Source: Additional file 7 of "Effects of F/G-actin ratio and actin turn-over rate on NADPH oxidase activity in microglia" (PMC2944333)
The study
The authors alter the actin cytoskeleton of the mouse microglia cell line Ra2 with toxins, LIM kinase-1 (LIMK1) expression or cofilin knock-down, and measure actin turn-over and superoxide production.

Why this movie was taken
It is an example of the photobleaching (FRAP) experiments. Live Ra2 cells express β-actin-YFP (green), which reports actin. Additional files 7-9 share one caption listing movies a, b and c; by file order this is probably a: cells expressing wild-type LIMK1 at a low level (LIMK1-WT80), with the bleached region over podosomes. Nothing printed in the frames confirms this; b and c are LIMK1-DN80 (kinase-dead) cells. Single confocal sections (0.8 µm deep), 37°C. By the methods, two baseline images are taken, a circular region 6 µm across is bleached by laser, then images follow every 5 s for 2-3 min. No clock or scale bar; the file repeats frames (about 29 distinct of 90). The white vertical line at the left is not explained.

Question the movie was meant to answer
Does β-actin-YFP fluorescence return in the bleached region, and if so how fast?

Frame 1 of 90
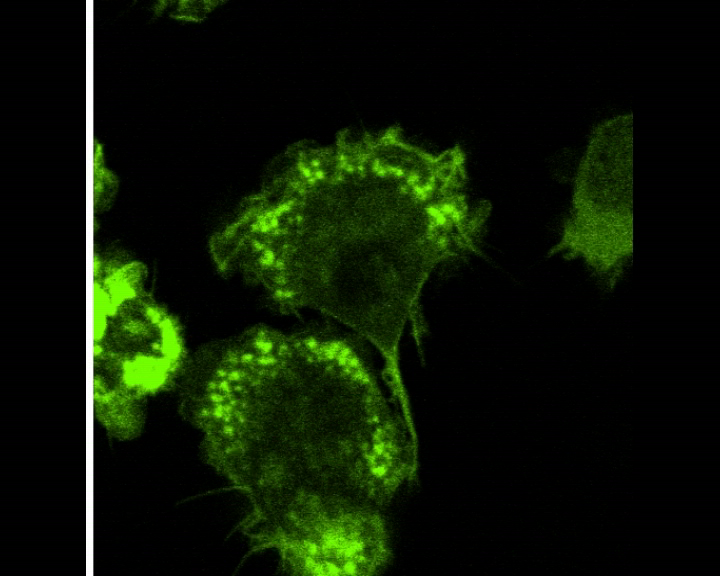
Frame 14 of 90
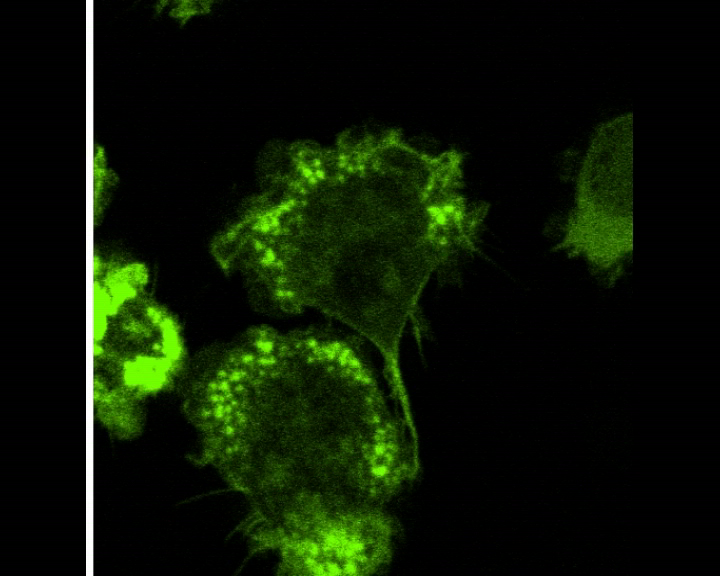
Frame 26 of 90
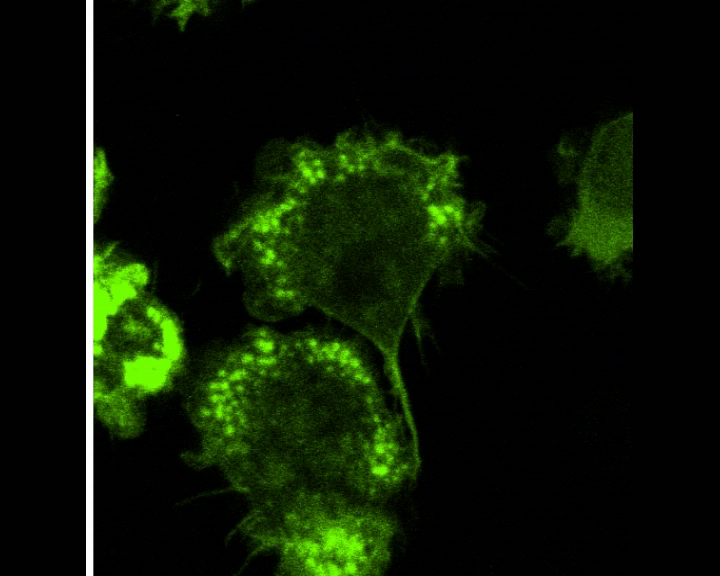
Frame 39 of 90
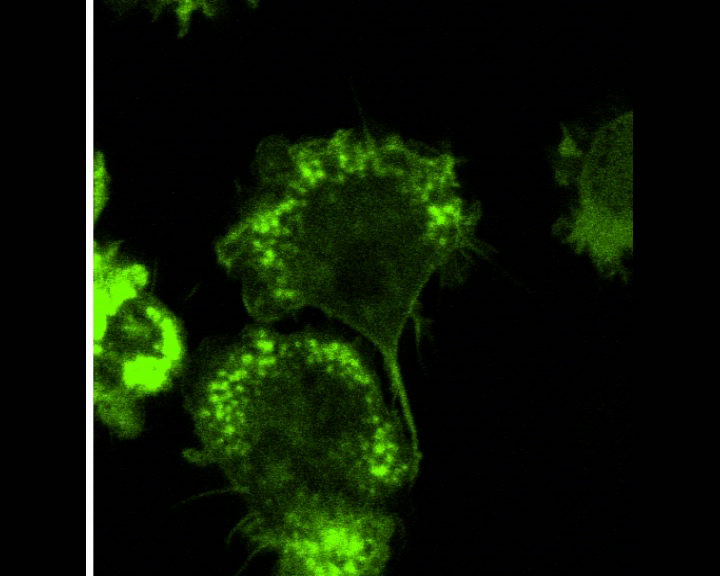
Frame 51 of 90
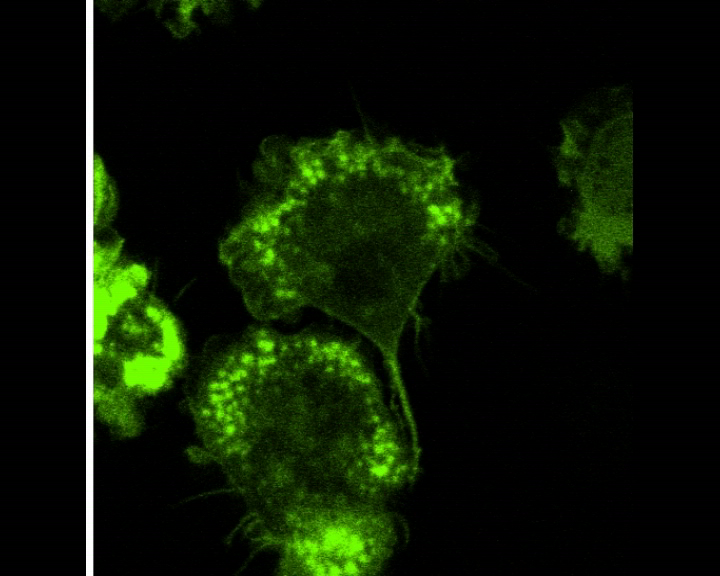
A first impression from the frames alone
A cell with smooth, diffuse actin becomes a spread, ruffled cell within about two minutes. Seen: the cell starts with a dense, almost uniform actin body and a few short basal spikes. A looped ruffle appears on its inner flank, then a veil above the body (about frames 51-61). From about frame 64 the dense body is dimmer and the whole profile is flat, ragged and mottled. Inference: the cell may be starting to spread, with actin moving from a diffuse or cortical pool into edge filaments. This cell was not bleached and shows no podosome belt in this section, so it may show a state that precedes podosome assembly. Thinning, tilt or a focus shift through a tall cell could give part of the same change.

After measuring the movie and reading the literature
Microglial cell extends one end, retracts the other
One unbleached immune cell, cut by the picture edge, loses an actin-bright band at one end and pushes out actin-rich sheets at the other within about three minutes, which fits an ordinary microglia starting or redirecting a crawl.

What cannot be tested comes first: one cell, cut by the image border, one confocal plane, no volume marker. Cause and mechanism are therefore inference.

What is seen is clear. The cell starts as a smooth dim body with a brighter band at its lower end. By the end the band has lost over half its brightness (98 to 45) and its margin has drawn back about 3 um. Ruffled sheets have grown from the left flank and top, the top by about 5.5 um. Nearly all area gained is at the upper end and nearly all lost is at the lower. The interior does not dim, the band fades from the start and not from frame 64, and a faint flank sheet is already present in frame 1.

Biology or focus? Up to frame 45 the controls average 3% change, while the flank brightens elevenfold and the band falls 23%. But area gained is then only 17% and lost 10%, against 49% and 24% at the end. From about frame 48 to 76 the field brightens 20% and podosomes lose sharpness, so the most dramatic part is confounded. Four larger profiles passing through the same change gain only 3-7% area, so focus alone is a poor account.

Counts: 2 of 6 profiles in this movie gain one region and lose another strongly, this cell and a small fragment, both cut by the border. None of 8 profiles in the two other FRAP movies does; one extends without retracting.

The best explanation is a microglia starting or redirecting a crawl. Cells had attached for only 60 minutes before imaging. Live rat microglia are reported to alternate between a condensed state without a lamella and a migratory state with one, and to turn by extending a new lamella elsewhere (PMC3423073). Only the actin-YFP view of the fading old end is additional.

The idea that a diffuse pool feeds the new edge and precedes podosome assembly is not established. Field-corrected visible signal dips to 0.87 and ends at 0.95, so transfer is neither shown nor excluded. No podosome cluster is seen by the end.

The paper does not mention this cell, and Figure 6A crops it away. The change is real, unreported for this cell, and ordinary. A side point: the late brightening could touch intensity readings in this example, but its effect on the paper's recovery fits was not tested.

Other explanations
1) Focus shift only (about 0.08). For: 20% common brightening and lower sharpness from frame 48; most area change falls then. Against: four larger profiles through the same shift gain only 3-7% area; a common 20% gain cannot raise a ruffle over twentyfold while a band halves; changes begin earlier. It probably exaggerates the late veil.

2) Spreading from a diffuse pool as a step before podosomes, the reader's inference (about 0.1). For: net area +26%. Against: one end retracts throughout; no podosome cluster seen at the end. Puncta 19 -> 26 versus 64-94 in podosome cells, a small rise that leans its way, but the counter also fires on ruffles. Needs 10-20 min of follow-up, which does not exist.

3) Thinning or tilt moving cytosolic signal (about 0.05 alone; may be part of the main explanation). Explains band dimming well, sharp flank and edge patches less well. Tilt after frame 26 is untested.

4) Reaction to the bleach (about 0.02). Bleach spot near (178, 404) is in another cell and no step occurs in the band at the bleach.

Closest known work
PMC3423073 (passages opened): live rat microglia alternate between a migratory state with a lamella and a nonmobile state with a condensed body and no lamella; some change direction, but only after extending a new lamella at a different location. Lamellae ruffle constantly; podosome clusters lie in the lamella. Same: lamella emerging from a condensed-looking cell, and a possible change of direction. Differs: primary rat cells, shape imaging without an actin reporter. Left as new: only the live beta-actin-YFP view of one Ra2 cell, with the old end dimming as the new one forms.

PMC3522597 (abstract only): polarised protrusion and retraction in other cells. PMC2652108 (abstract only): filament and monomer actin in lamellipodia, the unresolved point for the band.

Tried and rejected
Stage drift, saturation and splicing rejected; bleach effect rejected by distance. Claim that this cell alone in its field switches ends dropped: a border fragment also does. Claim of conserved total dropped: it dips to 0.87. Vacuole tracking failed (minimum on the window corner), and body shifts after frame 39 have falling correlation; neither is used. The puncta counter is weakly specific.

